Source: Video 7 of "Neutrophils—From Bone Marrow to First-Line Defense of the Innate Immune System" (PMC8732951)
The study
A review of neutrophil (PMN) biology, covering migration, interaction with the extracellular matrix and immune functions, illustrated with the authors' laboratory's films of neutrophils in an in vitro chemotaxis assay.

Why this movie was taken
It illustrates how neutrophils behave in the presence of bacteria. PMNs (human in the related videos) are embedded in a type I collagen matrix, exposed to a gradient of the bacterial peptide fMLP and placed next to E. coli. There is a single field of view. The opening is phase contrast in grey; later frames overlay fluorescence. Blue is DAPI, a DNA stain used in this assay to assess NETosis (release of nuclear DNA). Red is not defined for this video; in related videos it is dihydrorhodamine, reporting reactive oxygen species, but E. coli are stained red in another. Text and measuring lines were added by the authors. Scale bar 40 µm; frame interval not stated, and the printed clock is hard to read. Many movie frames are repeats.

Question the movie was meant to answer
How do the shape and outline of neutrophils change over time near bacteria, and does anything change in neighbouring cells or in the DAPI signal?

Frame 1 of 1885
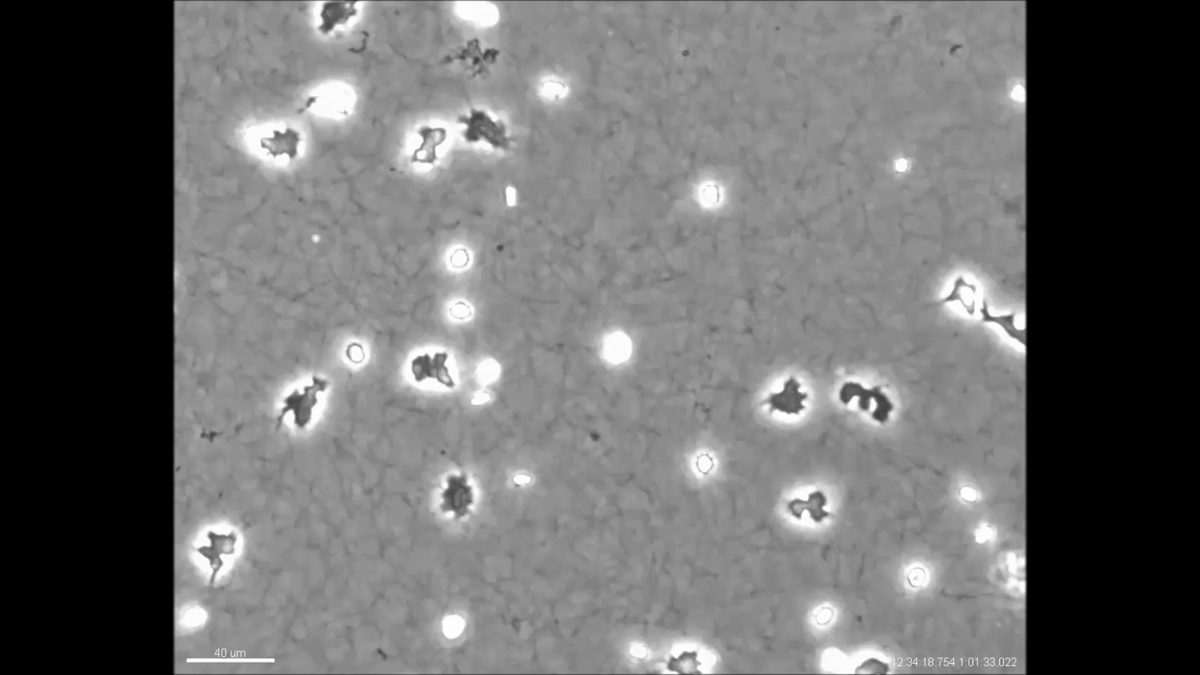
Neutrophils are scattered through a collagen I gel, a simplified version of the connective tissue they cross to reach an infection. The bacterial peptide fMLP binds formyl peptide receptors, G-protein-coupled receptors that direct actin assembly toward the source. In 3D gels, neutrophils push out a front, squeeze through the pores and contract the rear, with little need for integrin adhesion. Near bacteria they can engulf their prey, release granules, produce reactive oxygen species or, in some cells, expel chromatin as NETs. The experiment asks how their outlines change beside E. coli, with DAPI testing whether DNA becomes exposed.

At this point many neutrophils look activated: their bodies are irregular, about 15–25 µm long, with lobes and ragged edges, and a few carry thin tails that could be trailing uropods. Such outlines fit actin-driven protrusion in cells gripping or threading between the faint fibres, but one frame cannot show who is moving. Other cells are round, roughly 10 µm across and smooth-edged; they may be resting, arrested, dying or another blood cell type, and some are simply out of focus. The small dark specks could be bacteria or debris. With no fluorescence shown yet, neither DNA release nor oxidant production can be judged.

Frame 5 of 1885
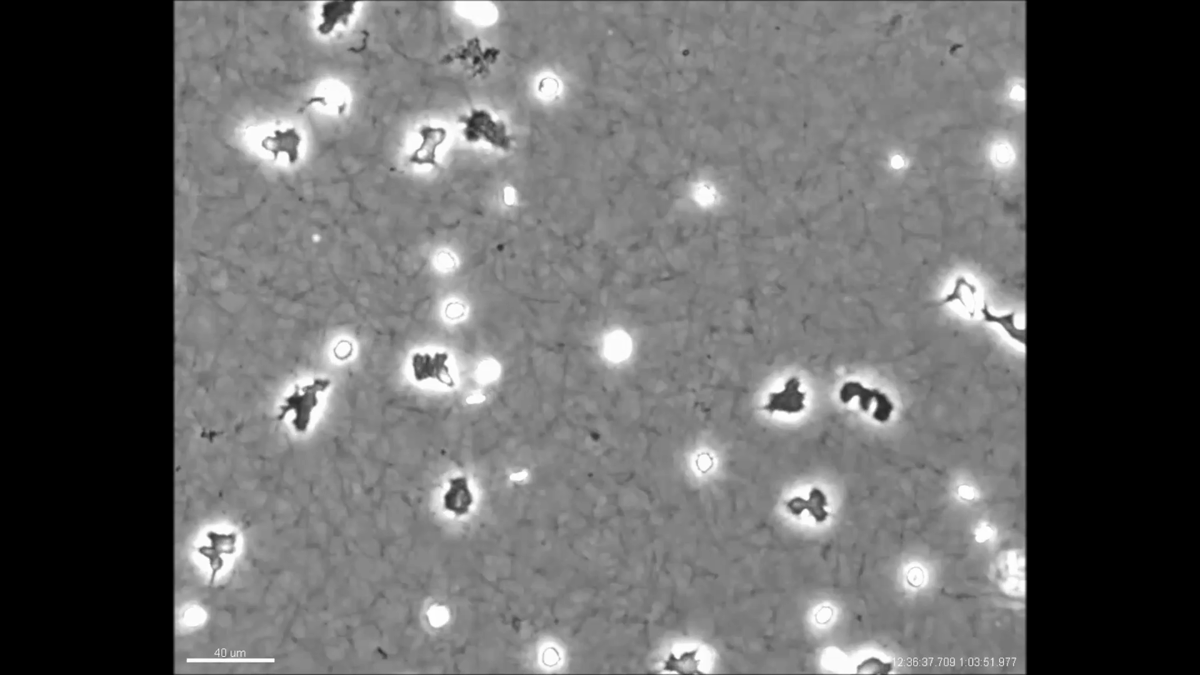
Over about 2.3 minutes by the printed clock, the irregular neutrophils remodel their edges without travelling. Cortical actin is probably being built and contracted locally, with no single front winning. The clearest case is the ragged cell right of the lower-left tailed neutrophil: it loses much of its fringe and becomes more compact, while the tailed cell reshapes its lobes but keeps its tail anchored. The paired cells on the right hardly move, so this is not coordinated chemotaxis yet.

Several smooth, round cells instead shift by roughly 3–9 µm, mostly in the same direction, while the collagen fibres stay fixed, and new round cells enter view. So my earlier suggestion that round cells might be arrested does not hold for all of them. Because they show no front or tail, passive drift of loosely held cells seems likelier than crawling, though others stay put and fast amoeboid movement between frames cannot be excluded. No cell visibly engulfs bacteria, and no fluorescence is shown yet.

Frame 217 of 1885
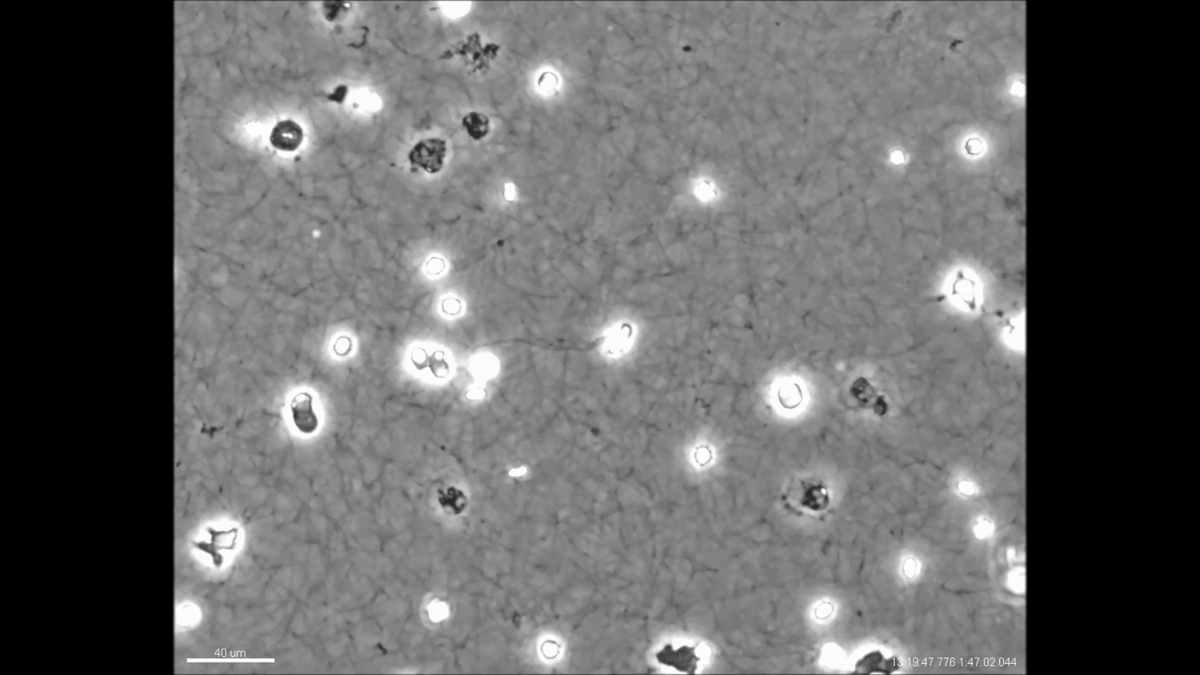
Over about 43 minutes by the clock, neutrophils stop remodelling and break down one after another. The sequence repeats: a ragged cell retracts its protrusions, becomes a smooth, bright, swollen-looking body, then abruptly turns dark and granular with its halo much reduced. The smooth stage lasts roughly 6–15 minutes. The right-hand cell of the upper pair and the cell beside the tailed neutrophil round up together within about 2 minutes, yet the first fails about 9 minutes in and the second only at 14–15. The other member of the upper pair and both lobed cells on the right follow; the tailed cell stays irregular.

Losing cortical actin would explain the rounding; in NETosis studied elsewhere, actin disassembly comes before the other steps (PMC7502743). Membrane rupture with leakage of cytoplasm would explain the loss of contrast, but bacterial toxins or other necrosis could look similar, and DNA release is untested without DAPI.

The bright round central cell meanwhile sends out thin strands. A stub about 19 µm long at 9 minutes reaches some 80 µm, past the cluster to its left, by 16 minutes, and then fades and shortens. Growth from the cell fits a membrane extension such as a cytoneme, which neutrophils meeting bacteria can extend to 100 µm (PMC3736131).

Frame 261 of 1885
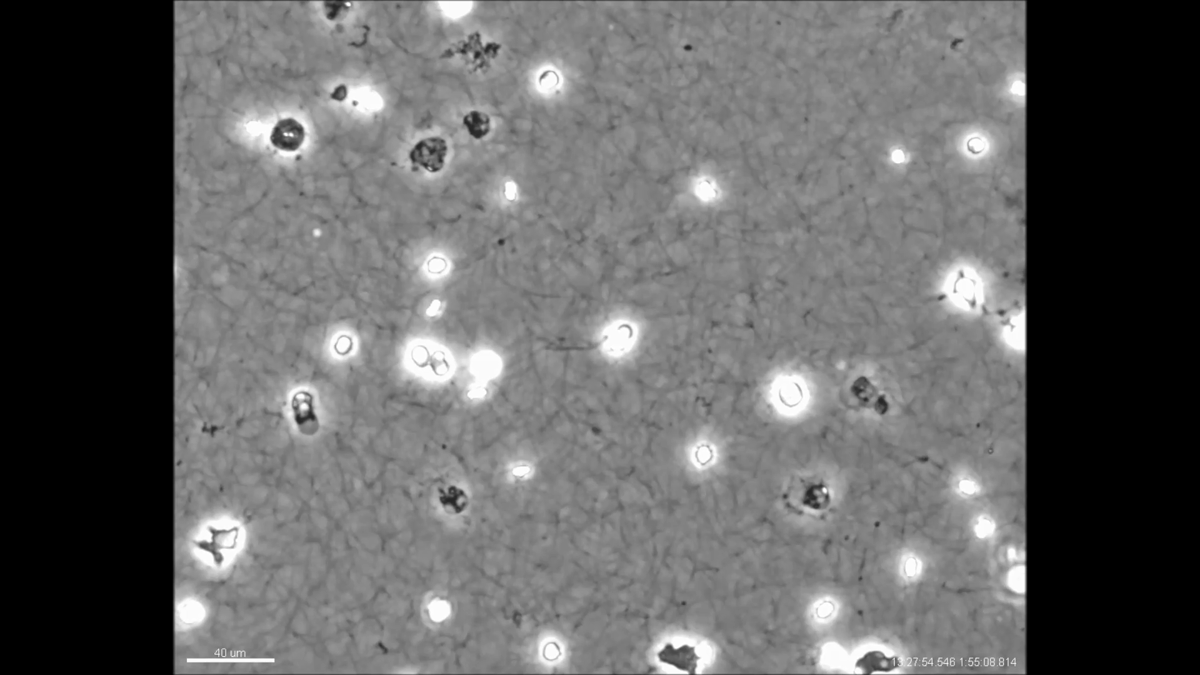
Another neutrophil, the smooth two-lobed cell at the far left, breaks down within about the first 1.5 of these 8 minutes. Its halo collapses and its interior turns granular, leaving a pale lobe at one end, then it barely changes. Abrupt failure followed by a stable remnant fits membrane rupture with loss of cytoplasm; the pale lobe may be a bleb drained of organelles. NETosis and other lytic death remain indistinguishable without DAPI.

Its neighbours do not follow: the tailed neutrophil keeps its irregular outline, and the large round cell and the lobed pair in the cluster stay bright, again suggesting triggers within each cell.

Late on, one small ring above that cluster is replaced by a narrow bright body, as if a disc had tipped on edge. Its size, roughly 8 µm, suggests some round "cells" are erythrocytes rather than resting neutrophils, though exchange with another cell is possible. The strands of the central cell keep shortening while the cell stays put, so they are probably being withdrawn or breaking.

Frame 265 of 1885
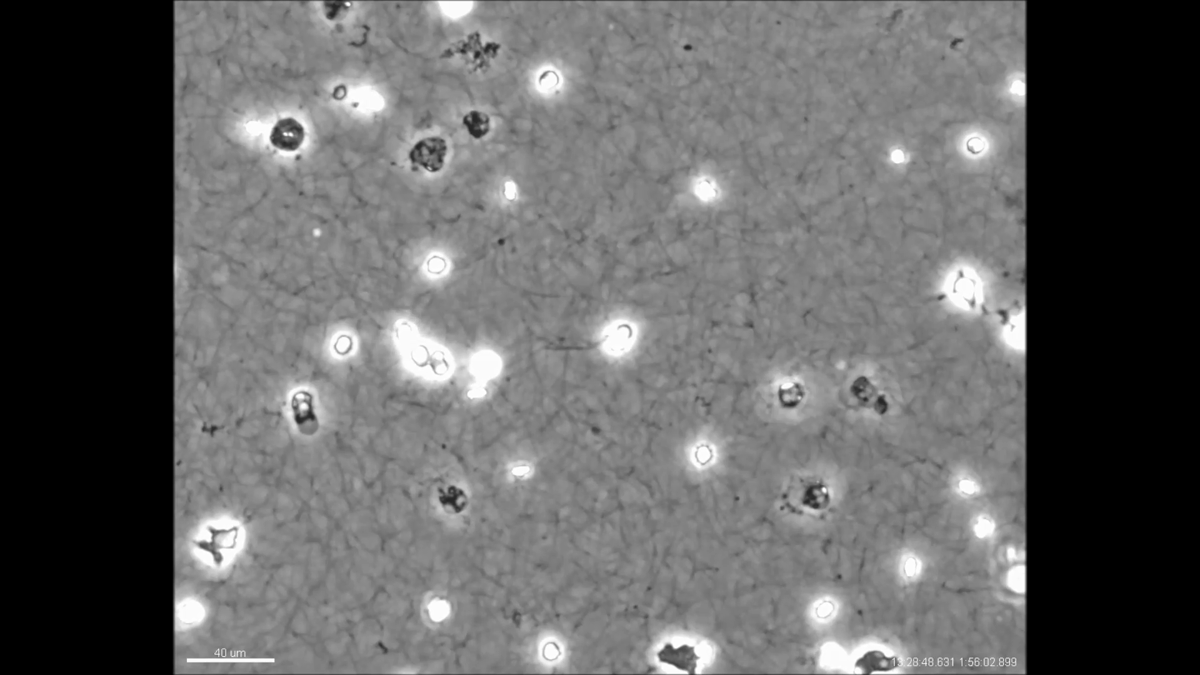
The large round neutrophil on the right, bright and smooth through the previous 8 minutes, breaks down within this 54-second step. Its thick halo collapses, leaving a granular body about 12 µm wide with one bright patch, smaller than the roughly 15 µm cell before it. A faint pale zone surrounds the remnant. The slow rounding followed by sudden failure fits membrane rupture and cytoplasm escaping into the gel; the pale zone could be spilled contents, a thin membrane ghost or decondensed chromatin, and phase contrast cannot say which. The tailed neutrophil, the central cell and the lobed pair keep their state, so the trigger still looks cell-by-cell.

The narrow bright body above the lobed pair disappears while a similar one appears against the pair's upper-left edge. If it is the same cell, it moved about 18 µm in under a minute, probably by drift followed by lodging. Such mobility makes exchange of cells as plausible as my earlier tipping-disc reading.

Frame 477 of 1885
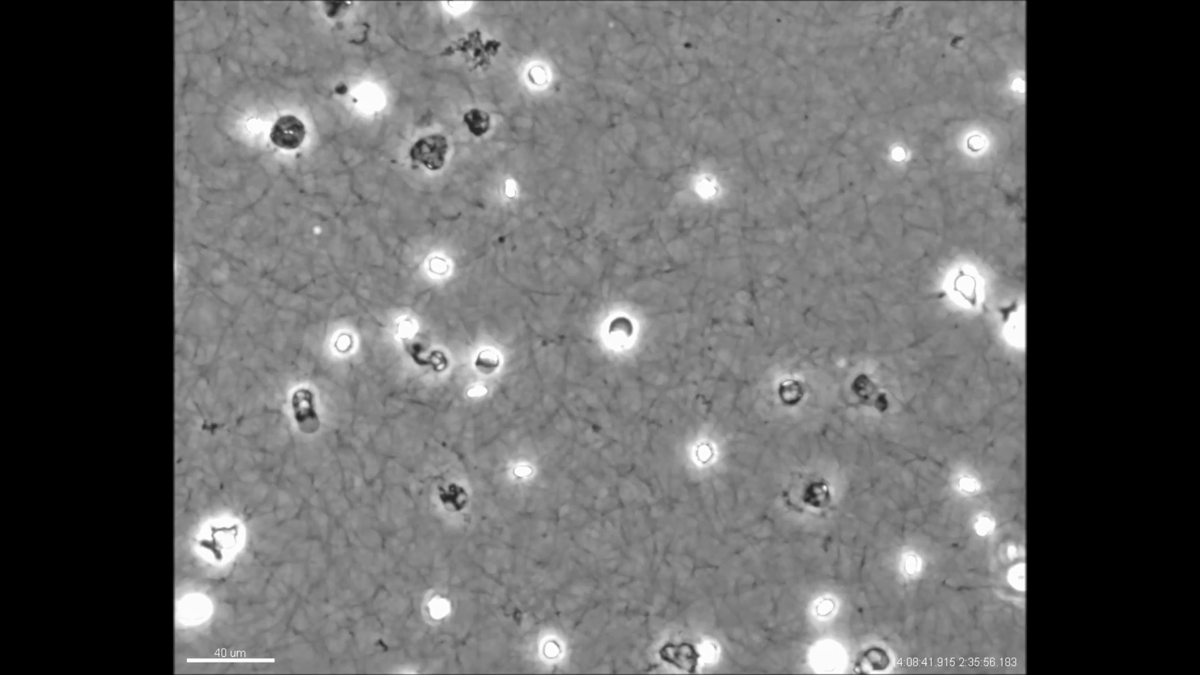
Over about 40 minutes by the clock, neutrophil breakdown continues cell by cell. The lobed pair fails first, roughly 7–14 minutes in, leaving a pale lobe joined by a dark neck to a granular one, while the small bright body at its upper-left edge survives. The swollen cell beside the pair stays intact until the last 7 minutes, then loses most of its halo. One ragged cell at the bottom edge loses contrast by mid-interval and another near the end, so rupture probably does not require complete rounding first.

The central neutrophil changes more slowly: it rounds up as a dark crescent enlarges inside it, perhaps because its contents are separating or a bleb is swelling. Its strand breaks into dots and fades, which favours a thin membrane tether or retraction fibre over collagen. The tailed neutrophil remains irregular, so neighbours' deaths do not quickly force its own. Without fluorescence, NETosis remains unproven.

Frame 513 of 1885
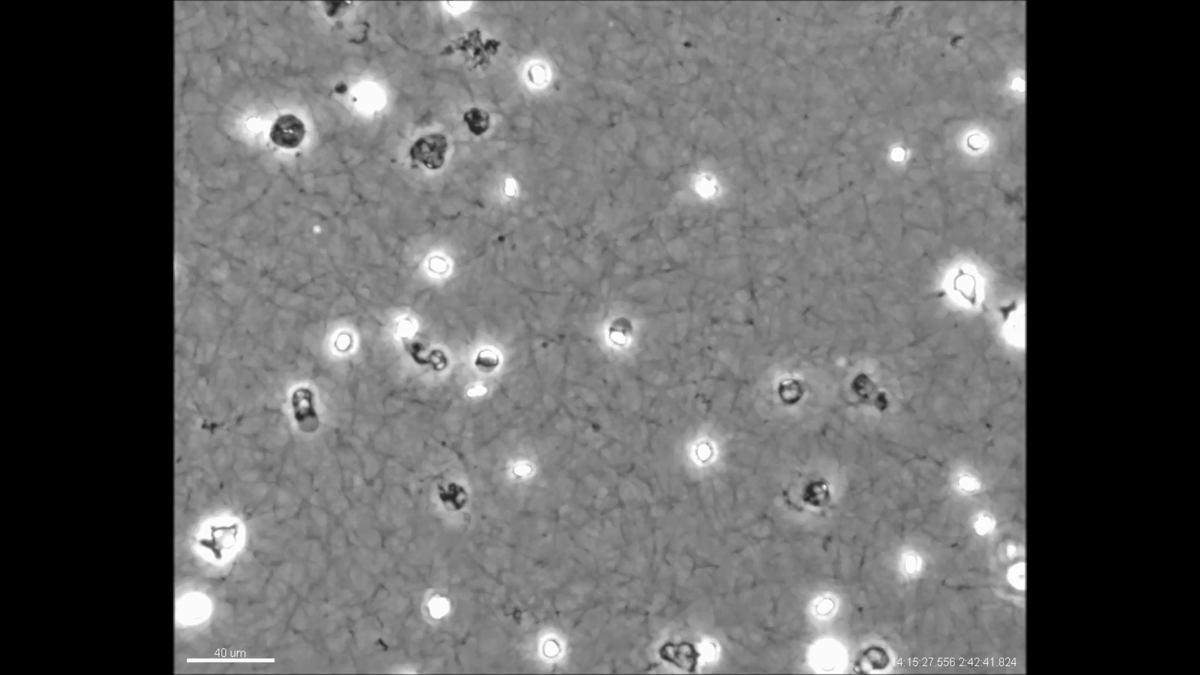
The central neutrophil now fails at the end of its slow rounding. Over these nearly 7 minutes by the clock, its dark crescent first deepens and then, within about two minutes, the halo collapses and the crescent fades to a pale grey cap bulging from one side. The opposite part stays compact and bright, and the cell then barely changes. This probably means the membrane gave way and soluble cytoplasm escaped, bringing the cap close to the gel's refractive index while denser contents, perhaps granules and nucleus, stayed packed at the other pole. The result resembles the pale-lobed remnant at the far left, which favours the swelling-bleb reading of the crescent over simple separation of contents, though a cap of decondensed chromatin could look similar.

The half-collapsed cell in the cluster, the older remnants and the irregular tailed neutrophil hold their state, so this death again spreads to no visible neighbour. Without DAPI, NETosis remains untested.

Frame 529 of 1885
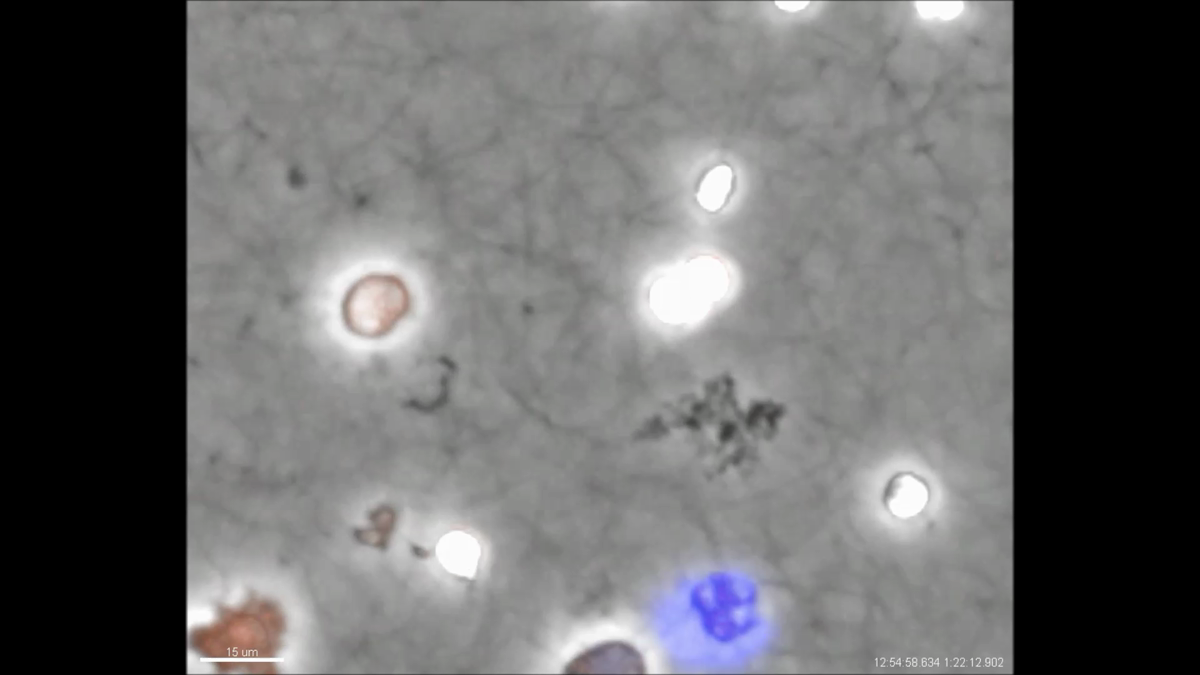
The movie steps back about 80 minutes to an enlarged part of the same recording: the dark aggregate and hooked fibre match, and both clocks imply the same start. Fluorescence now shows that one neutrophil has exposed DNA. Its place beside the aggregate identifies it as the upper-pair cell that lost its halo about 9 minutes earlier by the clock. Its DAPI-bright, lobed centre sits in a lopsided pale cloud about 20 µm across. DAPI enters intact cells poorly, so halo loss probably did mark membrane failure. The cloud could be spreading chromatin, as in early NETosis, or out-of-focus light; no threads are visible.

The round cell, the ragged cell and a small fragment carry the red label instead. It fills the cell bodies, fitting an oxidant reporter better than discrete bacteria, though its identity is unconfirmed. Both cells turned dark later on the clock, so the label precedes their breakdown. The bottom-edge cell, the other member of the pair, still has its halo and only faint DAPI.

Over 27 seconds, DAPI holds steady. Only the bright two-lobed body swings round and the elongated cell beside the fragment becomes compact, both within the last 13 seconds, by drift or active reshaping.

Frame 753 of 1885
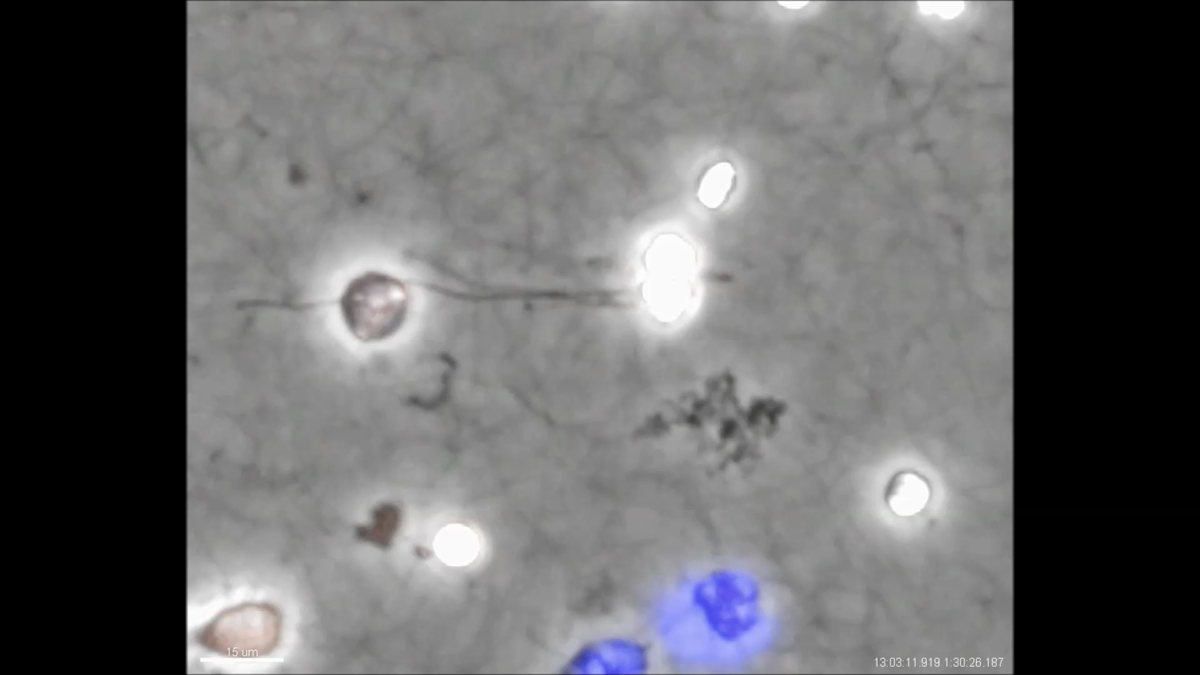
Membrane failure and DNA staining now separate in time. The bottom-edge neutrophil loses its halo about 1.7 minutes in by the clock, when its DAPI signal has barely changed. DAPI then climbs slowly but steadily for more than six minutes and is still rising at the end. Halo collapse therefore marks the moment of rupture, while dye entry or loosening of chromatin takes longer. Its DNA stays within the cell body, and the neighbouring DAPI cloud does not spread, so lysis is shown but NET release is not.

Later, the bright pair sends out thin processes. Short stubs appear about 5 minutes in; within roughly 1.8 minutes strands span some 40 µm to the round cell, and another segment then lengthens beyond it. The strands lack visible DAPI and grow from the body outward, favouring membrane extensions or flow-drawn tethers over NETs. They lie near the aggregate, well away from the central cell of the opening, so this is a second cell type of source or a second neutrophil doing the same thing.

The round cell meanwhile loses much of its red label and turns granular, with its halo intact and no DAPI, suggesting internal change before rupture. The ragged cell smooths mainly in the last 3 minutes, beginning the rounding seen before other deaths.

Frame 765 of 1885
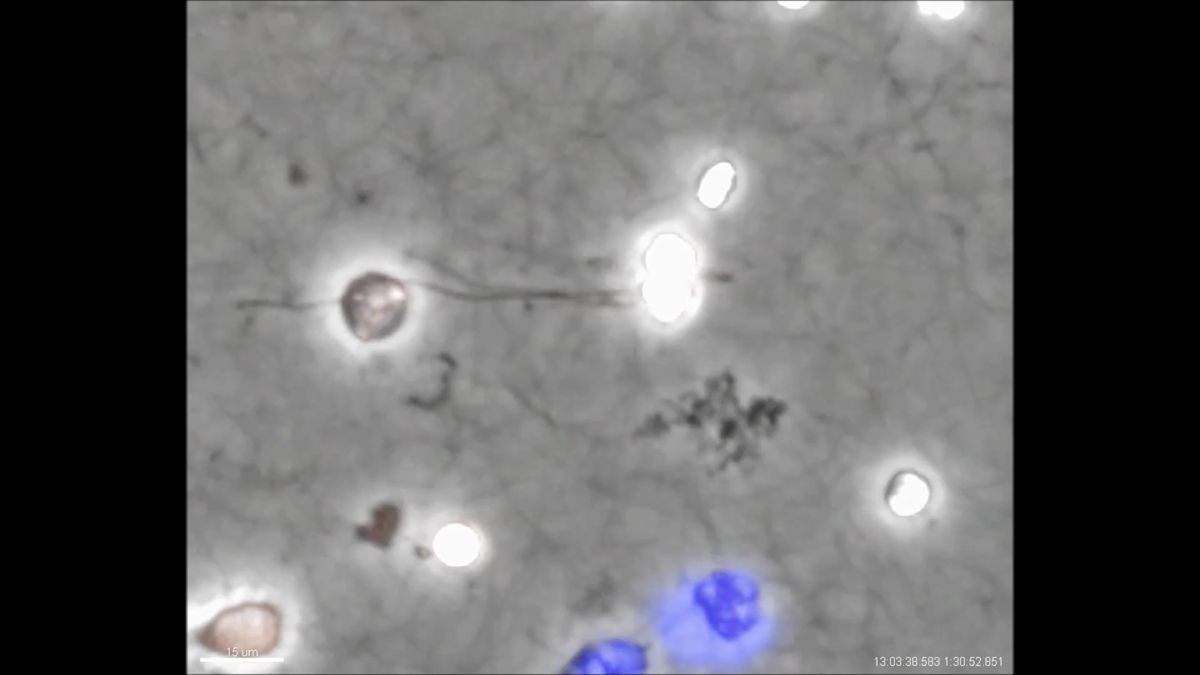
No neutrophil visibly changes state, but this interval cannot test whether the system has paused. The clock advances 27 seconds while the cells, strands and fibres stay the same in every detail, so the picture is effectively a repeat of the previous one. The strands that spanned about 40 µm in under two minutes may still be growing, and the unchanged DAPI in the two breached neutrophils does not show that their DNA has stopped loosening.

The state that can be read is the last one recorded: the round cell is granular with its halo intact, which fits a membrane that still holds, and the smoothed cell at the lower left keeps its outline and its remaining red label.

